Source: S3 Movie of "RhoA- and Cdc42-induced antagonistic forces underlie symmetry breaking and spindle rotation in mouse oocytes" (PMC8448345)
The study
The authors film living mouse oocytes during the second meiotic division, segment and track the DNA, measure movement of the cytoplasm, and use inhibitors and numerical modelling to ask how the spindle is positioned and reoriented.

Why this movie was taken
It is part of the basic description of untreated oocytes, comparing cytoplasmic movement at two stages. Left panel: metaphase II oocyte. Right panel: anaphase II oocyte; in this study meiosis was resumed with a brief ethanol treatment, without sperm. Grey is brightfield; yellow is H2B-mCherry, which marks the chromosomes. Particle image velocimetry (PIV) arrows, where drawn, give the direction of movement of cytoplasmic material, and their colour and size its speed; the arrow at top right of each panel is a 0.3 µm/min reference. The first and last frames show no other arrows. Single confocal plane, one image every 2 min, printed clock 0 to 68 min (its zero point is not stated). Scale bar 10 µm.

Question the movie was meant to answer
In which direction and how fast does cytoplasmic material move at each stage, and does the pattern differ between them or change over time?

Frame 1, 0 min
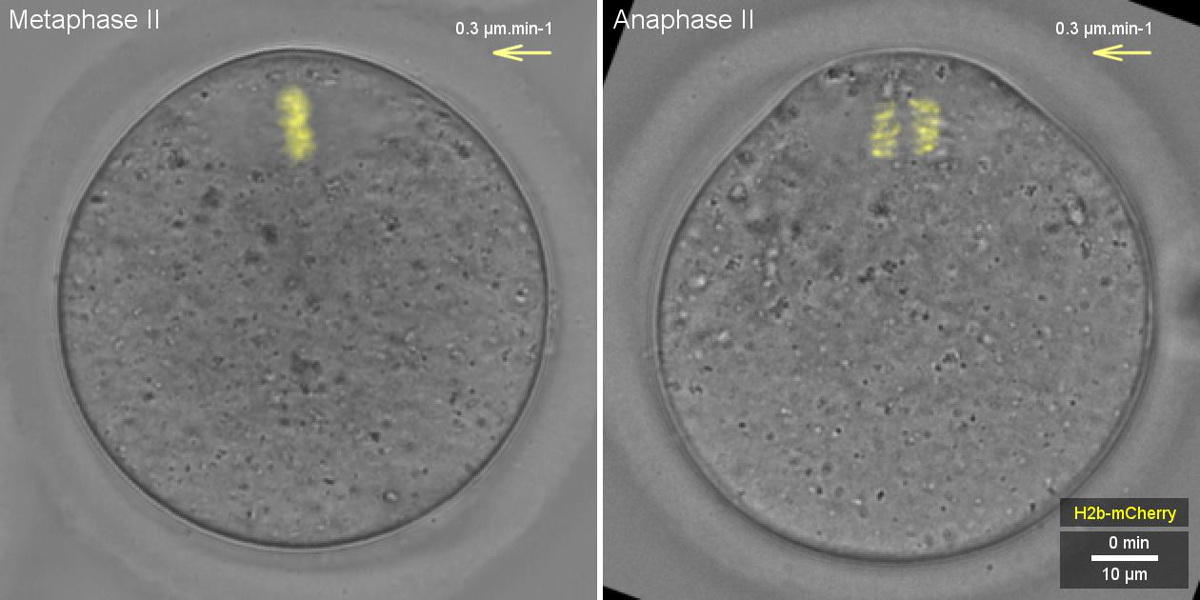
These are two mouse eggs in the second meiotic division, a very unequal division that must discard one chromatid set in a tiny polar body while keeping nearly all the cytoplasm. Both hold their chromosomes just under the cortex. From other work, chromatin-derived Ran-GTP induces an actin cap there (PMC3690527), surrounded by a myosin II ring (PMC3179692). Arp2/3-driven actin flow along the cortex can drag the cytoplasm into circulation, which helps press the metaphase spindle against the cap (PMC4966953), whereas cortical contraction can drive flow differently. Neither actin, myosin nor microtubules are labelled here; granules and organelles serve as tracers of cytoplasmic movement.

The metaphase egg is arrested, with H2B-mCherry in one compact plate standing perpendicular to the nearby cortex, so its spindle must lie parallel to the surface, within a granule-poor zone. The activated egg has already separated its sister chromatids into two parallel sets about 6 µm apart, both close to the cortex but one roughly 1 µm deeper, a tilt of little more than 10°. To expel only one set, this spindle will have to rotate much further. Its cortex is no longer round: straightened flanks rise to a blunt apex over the chromosomes, probably reflecting local actomyosin tension, while the metaphase egg remains nearly circular. Without PIV arrows, this frame says nothing yet about flow.

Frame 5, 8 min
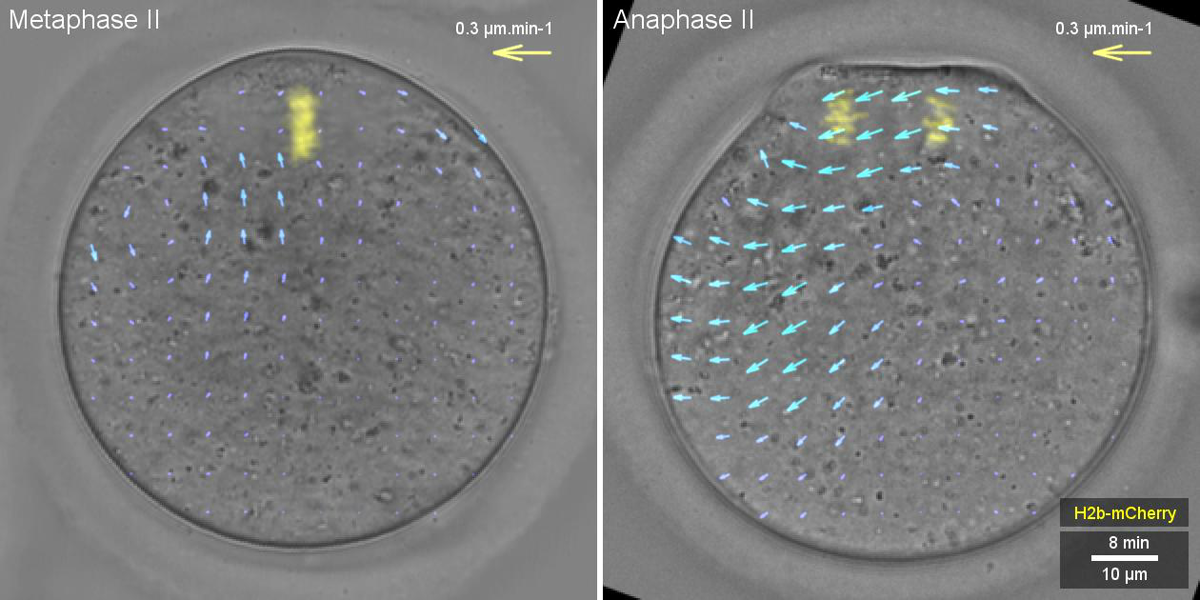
The activated egg is elongating its anaphase spindle: the H2B-mCherry sets move apart at a steady 1 µm/min or so, from about 6 to 15 µm. The slight starting tilt closes to nearly zero as the deeper set comes level, so rotation toward the cortex normal has not begun. Sliding of antiparallel midzone microtubules probably drives the elongation. One set travels about three times as far as the other, so the whole spindle also drifts along the cortex. Cytoplasm around the spindle and in that half of the egg moves the same way at roughly 0.15 µm/min, while the other half barely moves. The apex has flattened, with a shoulder near each set, perhaps because each set is organising its own cortical domain.

The arrested egg streams more slowly and in a different pattern. Material rises from the interior toward the spindle and leaves along the cortex on both sides, as expected if actin flows away from the cap. Its plate stays put. The one-sided anaphase flow shows no such loop, though out-of-plane return or slight turning of the egg cannot be excluded.

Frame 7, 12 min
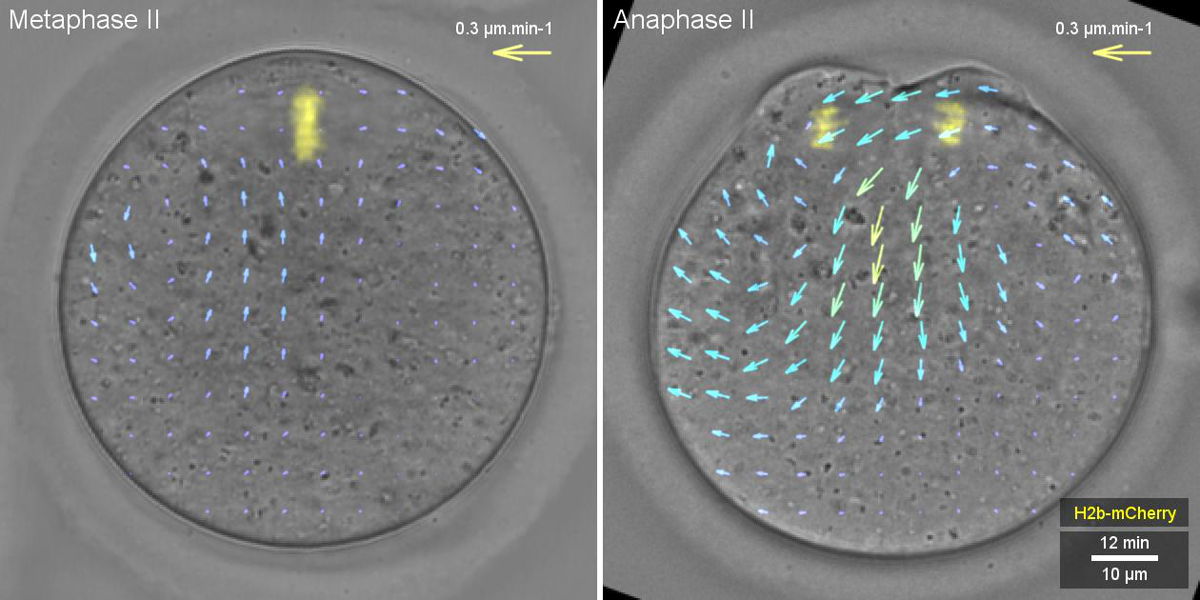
The activated egg has begun furrowing, and its cytoplasm now flows inward. The cortex between the chromatid sets dips, then sharpens into a notch by 12 min, leaving a bulge over each set. Midzone signalling through RhoA probably recruits contractile actomyosin here, on one side only because the spindle lies against that cortex; in other eggs the meiotic midzone furrows only the adjacent cortex (PMC3179692).

A jet drawn at just over 0.2 µm/min now runs from beneath the notch deep into the egg, while weaker flow climbs back along both flanks toward the bulges. The arrows appear averaged over neighbouring frames; granules compared from one frame to the next already move inward at about 0.4 µm/min. This reverses the metaphase circulation, so furrow contraction or bulging over the chromatin could be driving it; timing alone cannot separate these. The H2B-mCherry sets, now about 19 µm apart, separate more evenly and stay level with the cortex, so rotation has not started. Arrows across the granule-poor spindle do not match the chromatids' opposite movements, so PIV is a poor guide there.

The arrested egg keeps its slow stream toward the spindle and its plate stays put.

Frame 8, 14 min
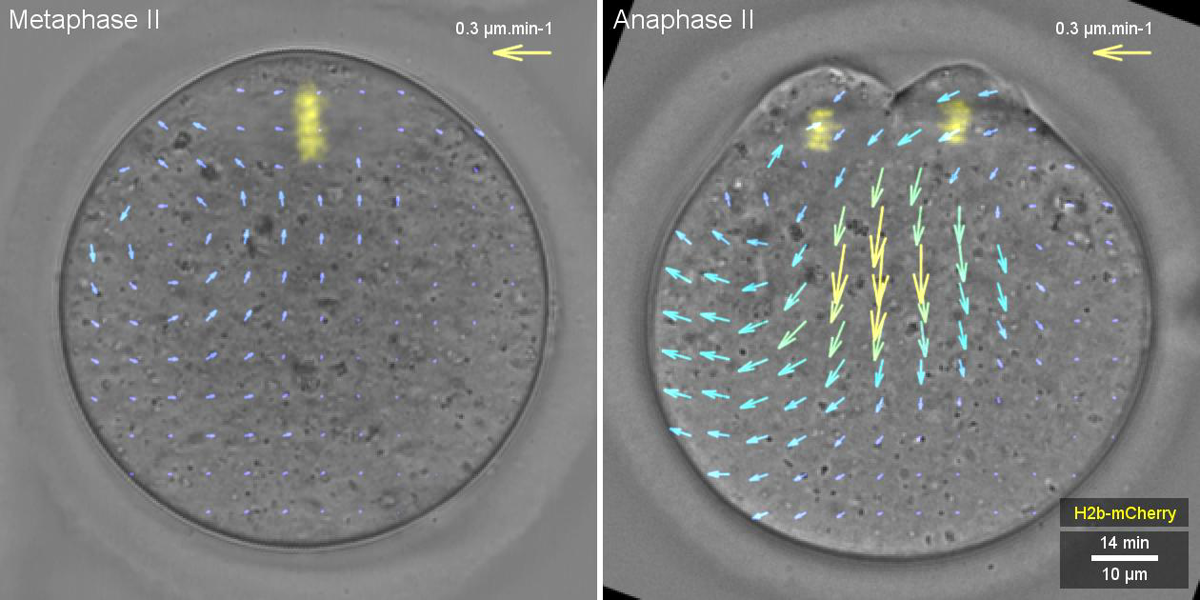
The activated egg is deepening its one-sided furrow, and the inward jet strengthens with it. The notch advances about 2 µm toward the spindle while the two bulges hardly rise, so ingression now accounts for most of the shape change. The arrows' peak climbs from about 0.2 to 0.3 µm/min, on a front that has broadened and moved deeper; granules followed frame to frame go faster still, near 0.6 µm/min, because the arrows smooth over time. This fits a contracting furrow pushing cytoplasm inward, although cortical flow toward the bulges could also contribute.

The circulation is becoming lopsided: on the side where flow fans out to the cortex, cytoplasm turns up into the nearer bulge, whereas return flow along the other flank has nearly faded. The H2B-mCherry sets still separate, to about 20 µm, so spindle elongation continues during furrowing. One set now lies about 1 µm deeper than the other, too little to call rotation.

The arrested egg keeps its slow stream, clearest as a loop on one side, and its plate stays put.

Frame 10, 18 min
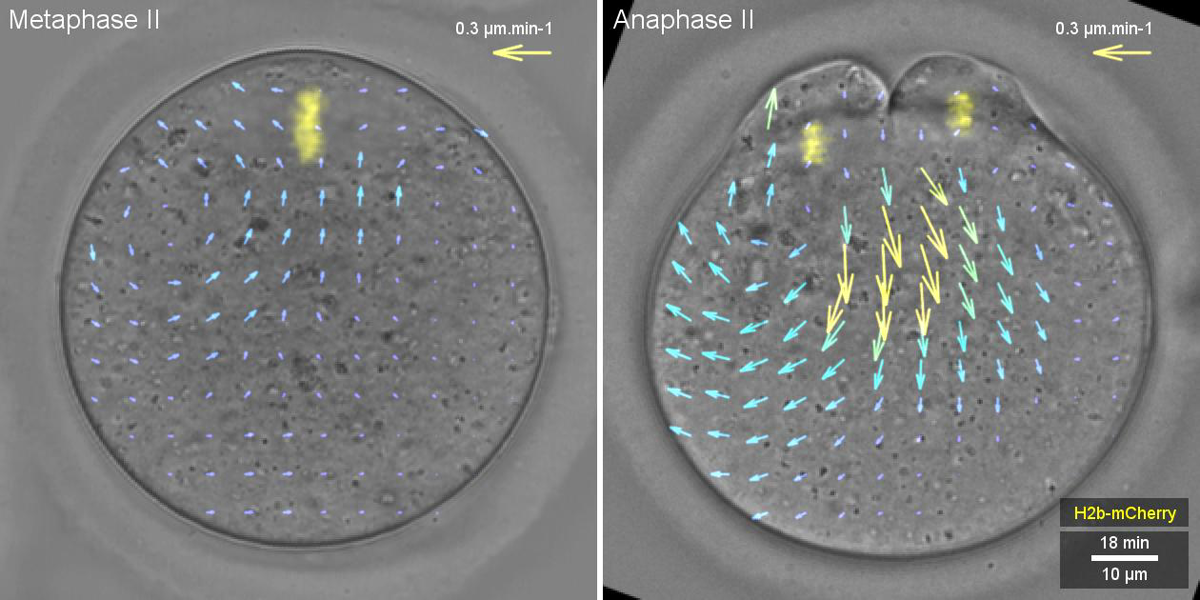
The activated egg has broken symmetry: its anaphase spindle is starting to rotate. One chromatid set sinks about 2 µm inward while the other rises about 1.5 µm into its bulge, tilting the spindle from roughly 3° to 12°, at a steady 2° per minute. Elongation continues, to about 23 µm, and the furrow cuts about 2 µm deeper, so the spindle turns while both are still under way.

The sinking set lies on the side of the stronger return flow. There cytoplasm climbs the flank at about 0.2 µm/min and enters the bulge outside the chromatids, moving opposite to them. The flow therefore does not simply carry that set; cytoplasm probably fills the space as one end of a stiff spindle swings inward. Furrow pressure near the midzone or unequal cortical pull could supply the torque. The jet stays near 0.3 µm/min, but its start now slants beneath the rising set.

The arrested egg keeps its slow stream toward the spindle and shows no tilt.

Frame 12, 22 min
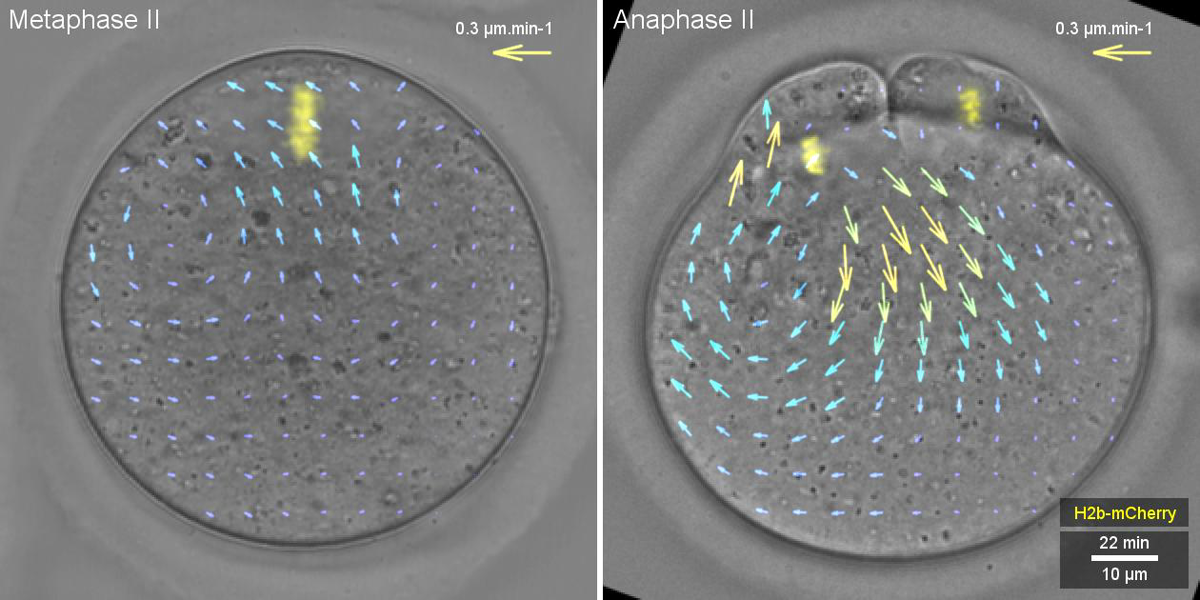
The activated egg keeps turning its anaphase spindle while one large vortex takes over its cytoplasm. The tilt grows steadily from about 12° to 17°: the inner chromatid set sinks nearly 2 µm, whereas the outer set moves mainly sideways within its bulge and rises under 1 µm. Spindle length reaches about 25 µm, with elongation slowing to roughly 0.6 µm/min. The furrow deepens only slightly, but its walls close against each other.

The jet is no faster, but its upper part slants further toward the outer set's side. Return flow along the opposite flank strengthens to about 0.3 µm/min, closing a loop beside the sinking set. Cytoplasm there still climbs as the chromatids descend, so drag from this visible flow should resist rotation, not cause it. Furrow pressure on the midzone or unequal cortical forces remain better candidates, and the rotation itself may help shape the lopsided circulation.

The arrested egg's slow stream now bends toward one side near the spindle, without turning its plate.

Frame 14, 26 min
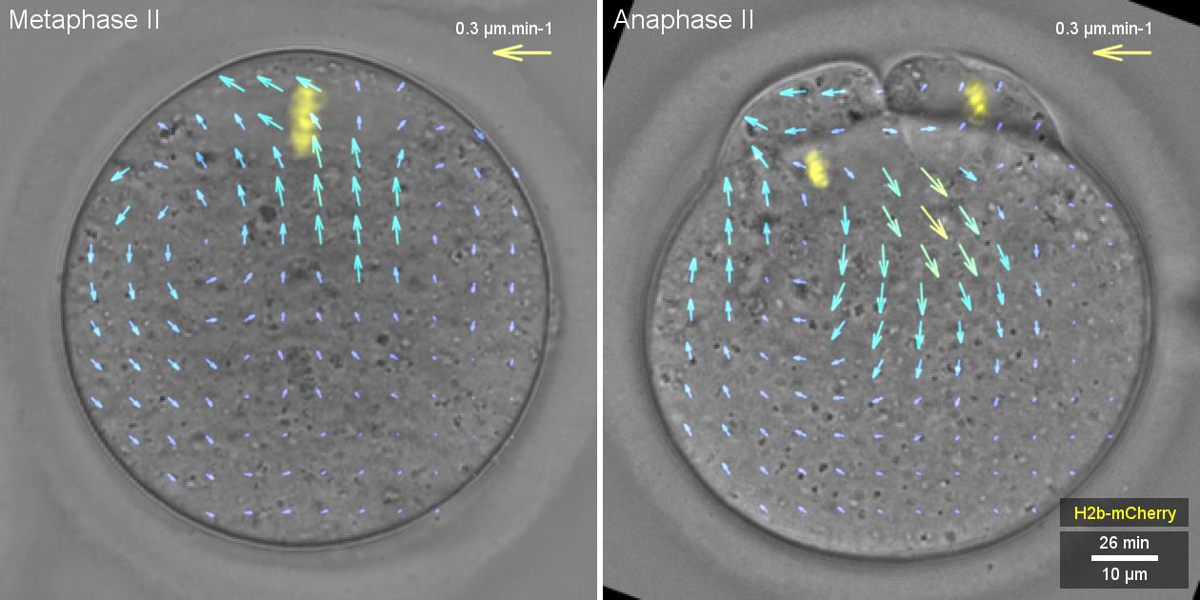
The activated egg keeps rotating its spindle although its circulation is fading. The tilt grows steadily from about 17° to 23°: the inner chromatid set sinks another 2 µm and the outer one rises about 1 µm. The spindle adds only about 1 µm, to 26 µm, so turning now outpaces elongation.

The furrow no longer deepens, and its visible tip may be slightly shallower. The jet drops from nearly 0.3 to about 0.2 µm/min, flank return flow weakens more, and deep cytoplasm almost stops. Jet and ingression slow together, consistent with furrow contraction driving much of the flow. Rotation at an undiminished rate argues against continued deepening being required, though sustained furrow tension or unequal cortical forces could still turn the spindle.

Above the sinking set, cytoplasm now moves away from the furrow and that bulge broadens at its shoulder, perhaps because its cortex is relaxing.

The arrested egg's stream strengthens modestly, to about 0.15 µm/min, with a clear one-sided loop; its plate remains untilted.

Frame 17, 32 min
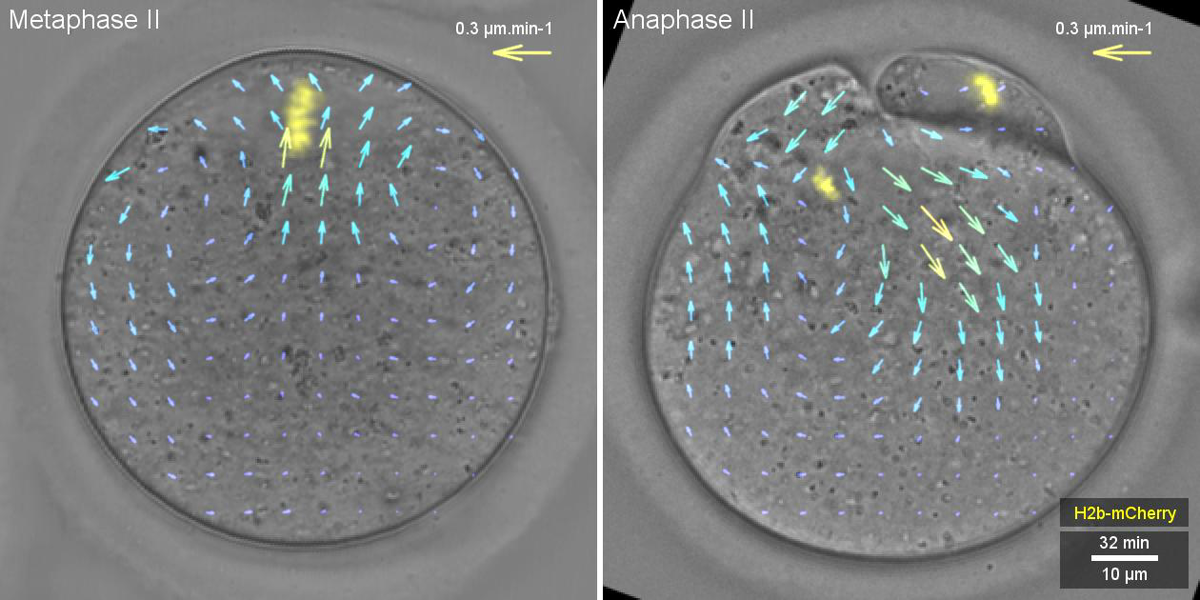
The activated egg is settling which chromatid set it will keep: the bulge above the inner set is starting to collapse while the outer one becomes the future polar body. The spindle turns from about 23° to 30°, slightly slower than before, and lengthens to about 28 µm. The inner H2B-mCherry set sinks 2 µm and the outer rises over 1 µm. The inner bulge drops and slopes away, opening the furrow cleft, whereas the smooth outer lobe widens. Probably the inner cortex is losing its chromatin-induced contractile or actin domain as Ran-GTP moves away; in other eggs each chromatid set maintains its own Cdc42 and F-actin domain at anaphase II (PMC3690527).

Bulge cytoplasm, previously moving sideways, now slants inward at roughly 0.15 µm/min but still heads away from the furrow, while the flank beyond keeps climbing to meet it. Flow above the sinking set no longer opposes the chromatids, so bulge collapse may be beginning to help push that end in, or simply following it. The jet recovers slightly and slants beneath the outer lobe, so the fading I noted at 26 min was temporary.

The arrested egg's stream reaches about 0.2 µm/min and now splits to both sides; its plate stays untilted.

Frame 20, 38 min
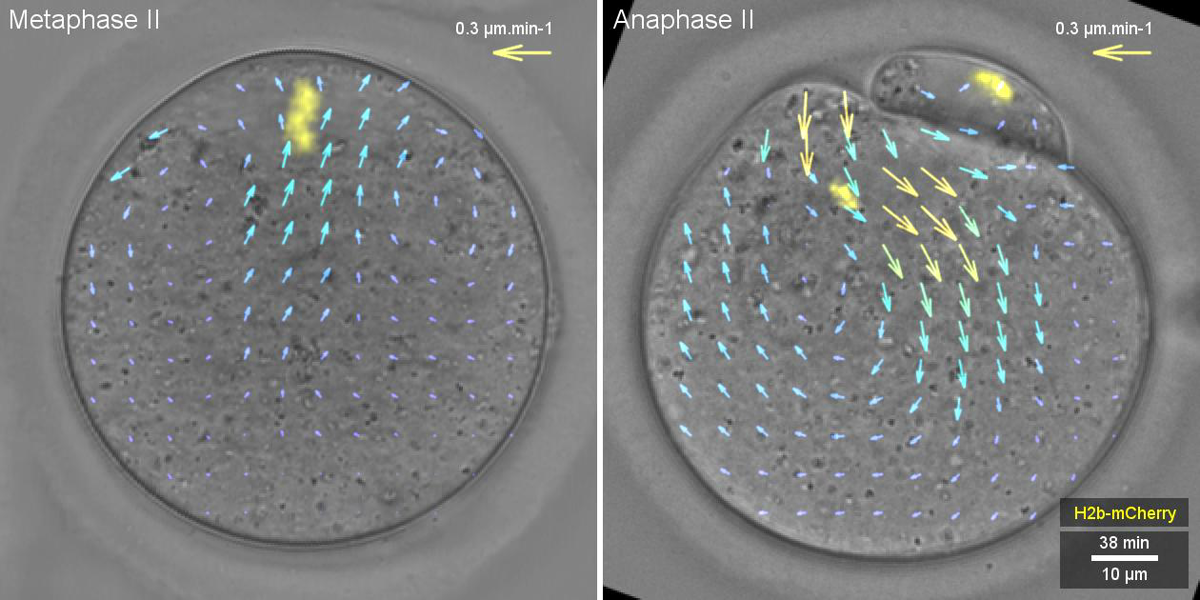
The activated egg is resorbing its losing bulge. The bulge's tip sinks about 2.5 µm, and its cytoplasm swings from slanting outward to running straight into the egg, drawn at nearly 0.3 µm/min and merging with the jet; granules followed frame to frame reach about 0.5 µm/min by the end. Cortical relaxation as chromatin leaves remains a likely reason; cortical contraction pushing cytoplasm inward would look similar.

The spindle turns from about 30° to 37° but has stopped lengthening at 28 µm, so midzone sliding has probably ended. The inner H2B-mCherry set moves about 1.5 µm deeper and nearly 3 µm sideways under the furrow, fastest in the last 2 min, while the outer set rises under 1 µm. Flow beside the inner set now runs its way, so drag could assist rotation. Yet over this interval faster inflow brings no clear gain in turning rate, so collapse probably does not set the pace.

The outer lobe's far shoulder kinks more sharply, perhaps as its neck begins closing there.

The arrested egg's stream slackens to about 0.15 µm/min; its plate stays untilted.

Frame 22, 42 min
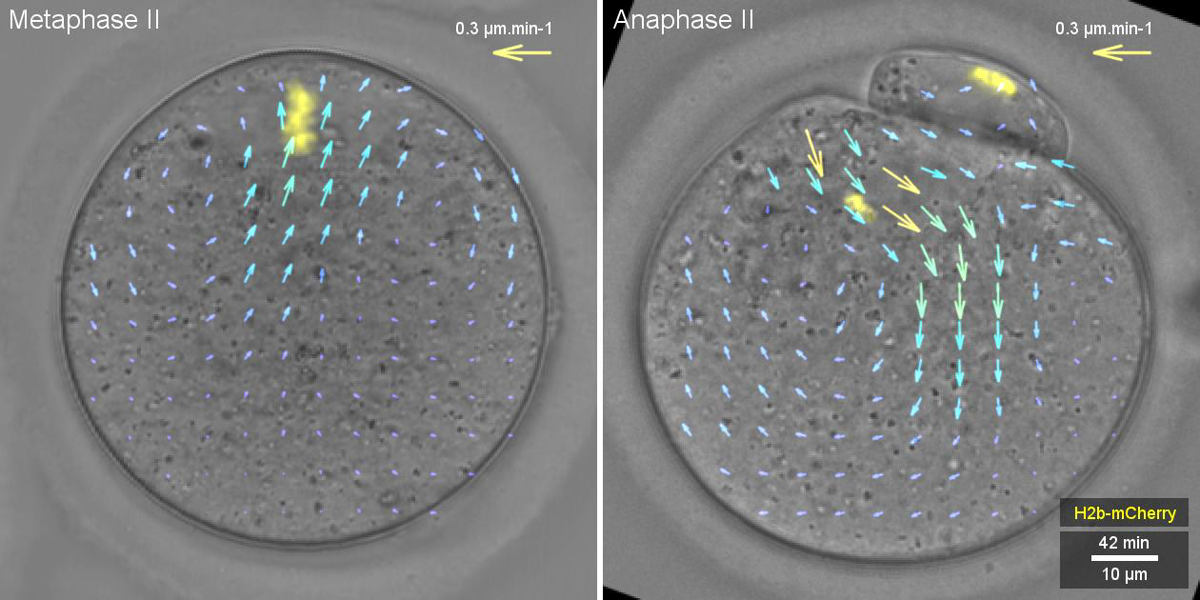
The activated egg is emptying its losing bulge into the interior and has nearly absorbed it into its rounded contour. The tip drops another 2 µm, and although the arrows shrink to a smaller patch near 0.25 µm/min, granules beneath the tip run inward at about 0.6 µm/min, the fastest this source has supplied. With little bulge left, that inflow cannot last. The jet's fastest zone contracts, and climbing flow along the nearby flank weakens.

The spindle turns from about 37° to 42-43° at constant 28 µm length, so rotation continues without elongation, and slightly faster than before. The inner H2B-mCherry set moves about 2.5 µm sideways and 1.5 µm deeper, along with the surrounding flow; the outer set rises under 1 µm. Drag or pushing from the emptying bulge is therefore more plausible here than earlier, but spindle tension or cortical forces could act too.

Cytoplasm below the outer lobe's far shoulder now moves inward to meet the jet, at about 0.1 µm/min. This probably reflects the neck contracting on that side as well, making the furrow less one-sided.

The arrested egg keeps its stream near 0.15 µm/min, with return flow along both flanks and its plate untilted.

